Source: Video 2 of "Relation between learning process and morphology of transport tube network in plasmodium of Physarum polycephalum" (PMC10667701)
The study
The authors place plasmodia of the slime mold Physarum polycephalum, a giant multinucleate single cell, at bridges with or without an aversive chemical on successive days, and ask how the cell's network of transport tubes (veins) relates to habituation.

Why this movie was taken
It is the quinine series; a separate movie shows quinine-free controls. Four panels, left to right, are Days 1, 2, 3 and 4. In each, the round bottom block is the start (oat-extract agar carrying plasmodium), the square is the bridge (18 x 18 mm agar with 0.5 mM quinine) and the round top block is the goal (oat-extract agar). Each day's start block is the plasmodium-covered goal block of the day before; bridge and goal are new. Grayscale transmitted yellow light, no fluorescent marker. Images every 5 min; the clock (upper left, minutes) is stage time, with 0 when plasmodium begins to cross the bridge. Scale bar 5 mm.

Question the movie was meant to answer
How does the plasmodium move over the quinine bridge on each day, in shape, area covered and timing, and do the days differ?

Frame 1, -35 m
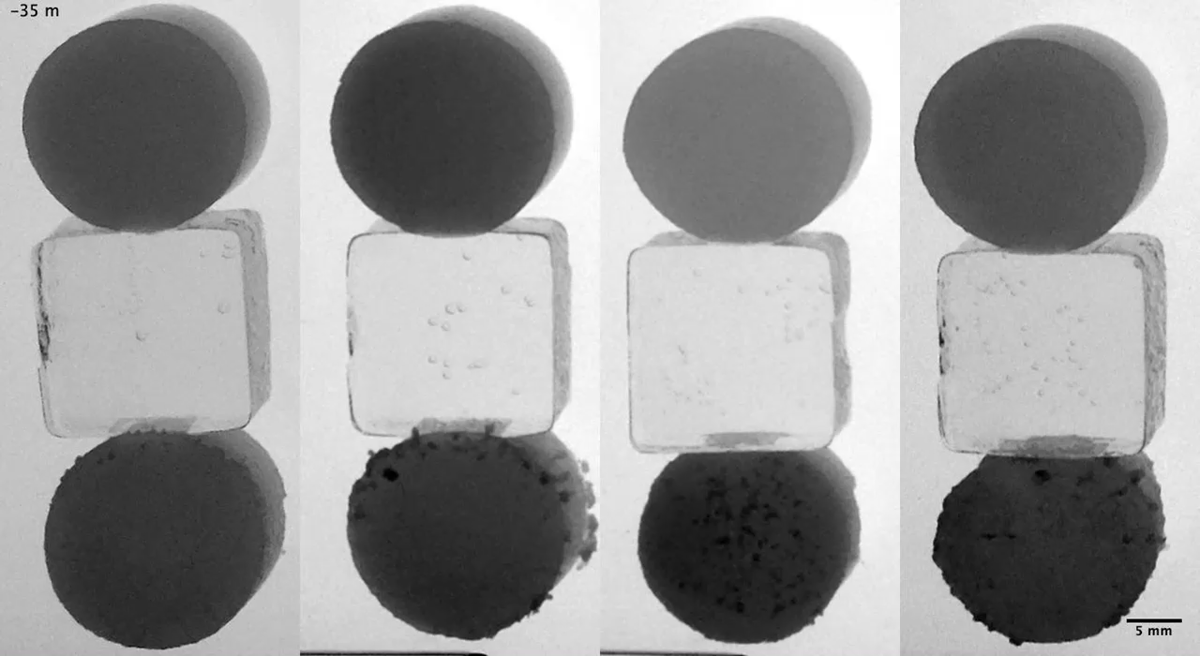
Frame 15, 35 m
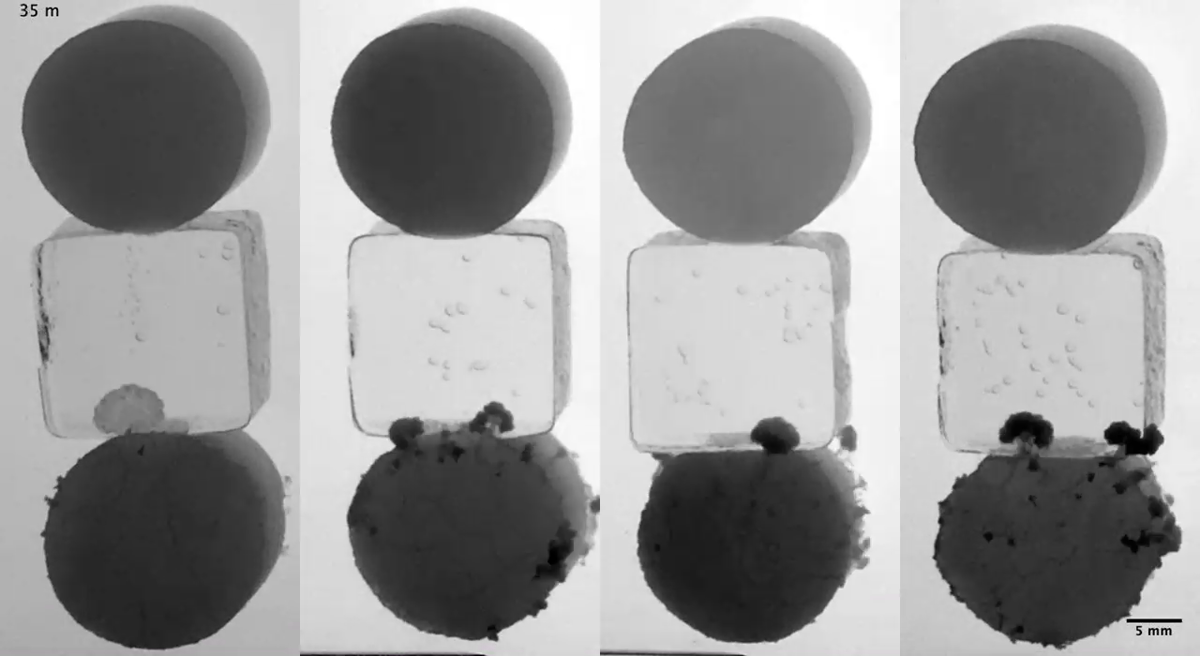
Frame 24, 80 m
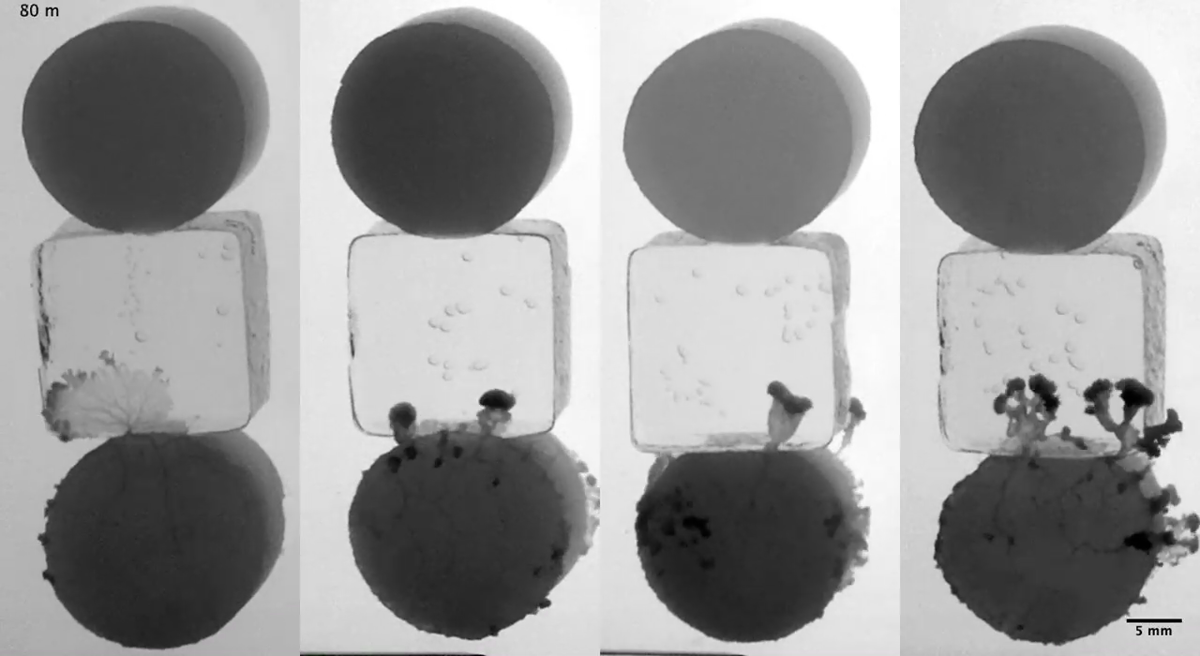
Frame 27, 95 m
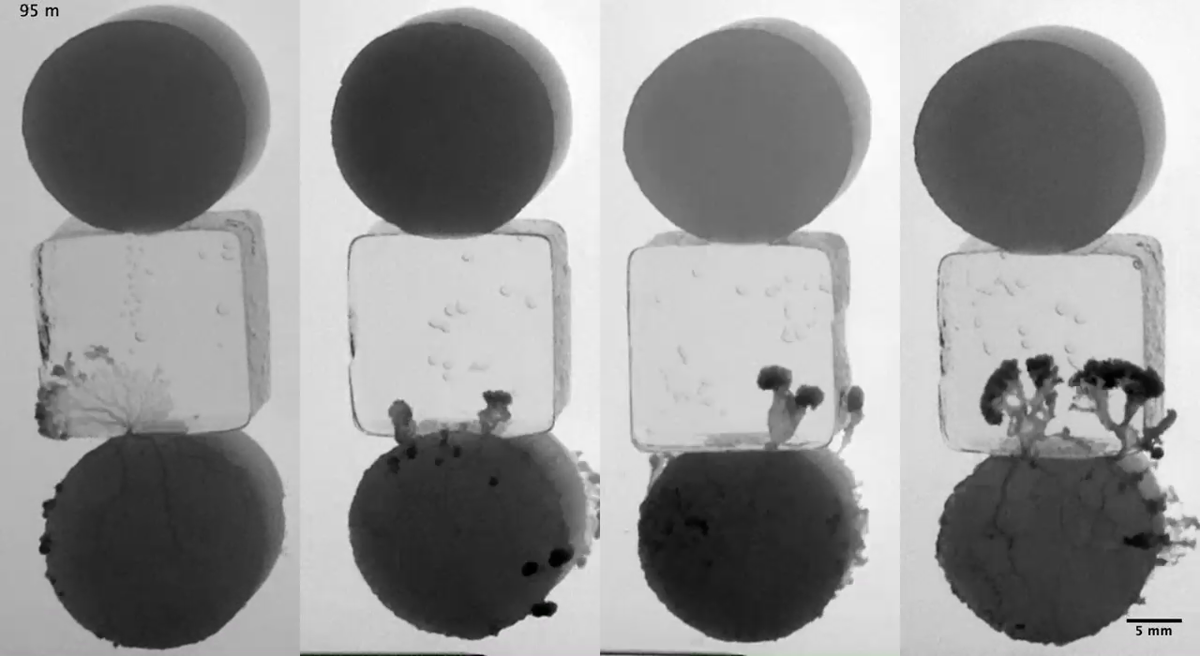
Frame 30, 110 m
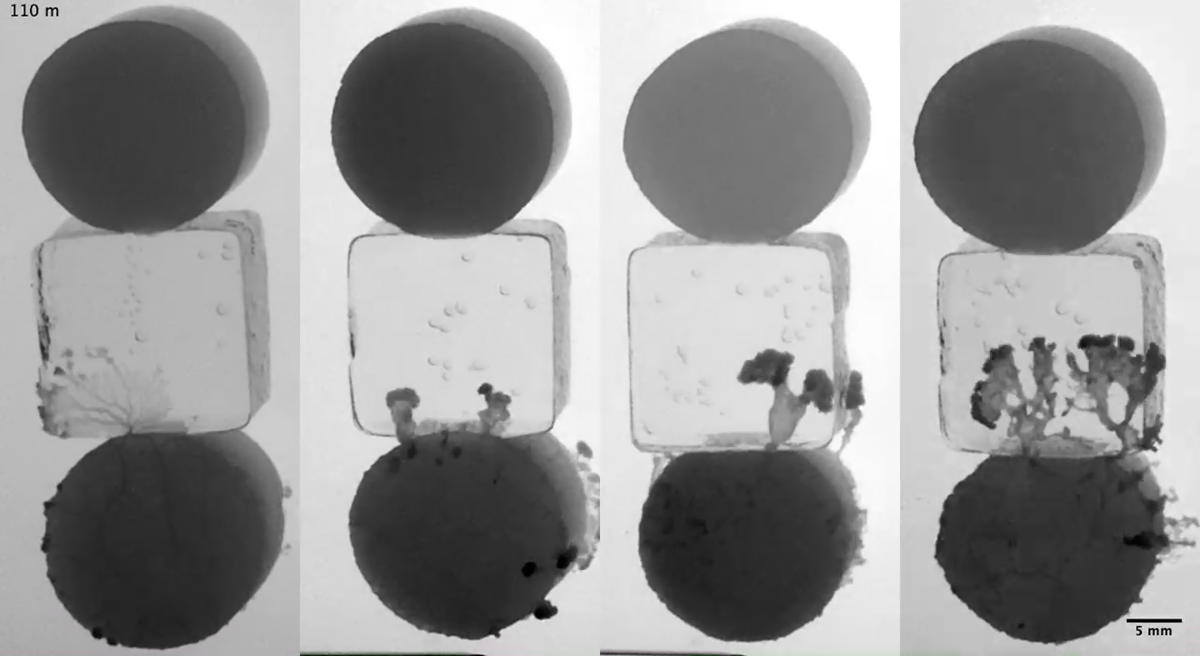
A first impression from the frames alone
The plasmodium's late state on one day's goal resembles its starting state the next day, so morphology may be carried over independently of learning. Seen: Day 2 ends with clumps scattered over the whole goal, and Day 3 starts with clumps scattered over its start block. Day 1 ends with a smooth goal, and Day 2 starts mostly smooth with some rim lobes. Day 3 ends with rim lobes plus surface clumps, and Day 4 starts with rim lobes plus small surface clumps. From the background: each start block is the previous day's goal. Inference: how gathered or spread the cytoplasm is may persist or recur overnight. It could set whether the next crossing begins as a thin sheet (Day 1) or thick lobes (Days 2-4), separately from any memory of quinine. The hours between 760 min and the next trial are unseen, and three loose matches could be coincidence.

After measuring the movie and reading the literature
Slime mold clumps do not reliably last overnight
A slime mold's clumps late on one day loosely resemble its clumps at the start of the next day's test, but all four filmed goal blocks switched between clumped and smooth within about two hours, so a match across roughly eleven unfilmed hours is most likely coincidence rather than a carried-over body shape.

What could not be tested comes first: this quinine sample's nights were not filmed in any supplied movie (S4 is another sample), and each series is a single sample. So carry-over is judged indirectly.

Each day's plasmodium-covered goal becomes the next day's start, so the cell's gross arrangement, smooth or gathered into clumps, might survive the night and shape the next crossing. I scored clumps as the fraction of block face darker than its surroundings, which finds visible clumps and gives zero on smooth blocks.

All three day-pairs can be called alike at some frame, none throughout. Day 2's goal ends with 6.2% clumps and Day 3's start opens at 8-14%, but that start is almost smooth (0.25%) when crossing begins. Day 3's match to Day 4 rests on the last hour of film. Day 1's smooth goal had been heavily clumped at 590 minutes.

The strongest evidence is turnover: four of four goals switched between clumped and smooth within two hours, at both thresholds tried, and clump fraction is uncorrelated with itself after 120 minutes. The unseen gap is roughly eleven hours, give or take a few.

For one control series the night is available, because S3's panels match S1's goals one to one. By eye, all three next-day starts are clumpier than the goals at 760 minutes, but only Day 2 to Day 3 is clearly separated under every setting; there the clumps arose in the last hour. Day 1 to 2 is ambiguous, and control clump positions last longer than quinine ones, partly because veins are counted. Carry-over of an hour or a few stays possible.

The second step, that clumping decides between thin sheet and thick lobes, is mixed. Against it, quinine Days 2 and 3 start crossing nearly smooth and make dense fronts, and clumped control starts make sheets. For it, front darkness ranks with start clumping across four control days; this is post hoc, with display-adjusted contrast.

The paper does not score clumps in the parts I saw. It makes a neighbouring claim: mesh-type starts, classed by the previous goal, cover more quinine bridge than tree-type starts, with no difference in controls. Its Figure 3A shows clumps multiplying on a start block within 65 minutes. The opened review reports habituation that is substance-specific and survives cell fusion.

Verdict: a real but loose resemblance; overnight carry-over not supported. Why clumps come and go is untested.

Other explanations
1. Whole-night persistence of gathered cytoplasm (about 5%). For: three loose matches; the start is literally the previous goal. Against: turnover in 4 of 4 goals; control Day 2 to 3 mismatch.

2. A recurring tendency to clump on certain days, without continuous persistence (about 10%). For: the Day 2 goal clumps in repeated bouts; rank agreement 30% against 17%. Against: the Day 4 goal clumps strongly, then ends smooth. Needs replicates.

3. Start clumping sets a thick front apart from quinine (separate claim). For: in 4 of 4 control days early front darkness (about 0.37, 0.46, 0.64, 0.44) ranks with start clump fraction at 0 min (0, 3.4, 3.6, 2.2%); post hoc, chance 1 in 24, and that clump score includes some veins. In quinine Day 1 is least clumped and has the thinnest front, and Day 4 is most clumped at 0 min and has the darkest. Against: quinine Days 2 and 3 are nearly smooth at 0 min (0.67, 0.25%) yet make dark fronts (0.66-0.88; 21-44% of pixels OD > 1), while clumped control starts on Days 2-4 stay at 2-17% of such pixels. Contrast was adjusted for display, so comparison between movies is rough.

4. Imaging artefact (about 5%): panel contrast differs (the Day 3 goal is light), biasing absolute percentages but not switching within a panel.

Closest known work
Nearest opened: PMC10667701 (the source). Same: blocks carried over, and goal morphology proposed to shape the next crossing. Differs: vein networks (tree or mesh) as part of learning, not clumps apart from learning. PMC10770251 (review, opened, passages only): reports Boisseau 2016 (habituation specific to quinine or caffeine) and Vogel and Dussutour 2016 (learned response survives fusion with extensive protoplasm mixing), neither original opened; hard to square with body arrangement alone replacing learning. PMC6478327 (abstract only): cytoplasm flow at onset of locomotion. Searches found no paper on clump persistence between trials. Left as new: only a measured clump turnover of 1-2 h in one quinine sample, a descriptive detail; the proposed carry-over is not established.

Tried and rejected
S4 as the missing nights of S2: rejected, panels do not match. Vein matching from S3 final goal to S1 next start: no signal, uninformative. Rim score: contaminated by block walls, used loosely. Front depth in S6: invalid for two of three panels, not used. Earlier wording '0 of 3 control pairs carry over' narrowed, since threshold and mask checks leave only 1 of 3 clearly separated. S3 Day 1 score inflated by thick veins; S3/S1 time offsets good to about 24 min. Two scripts stopped part-way on errors and were rerun with a corrected baseline.

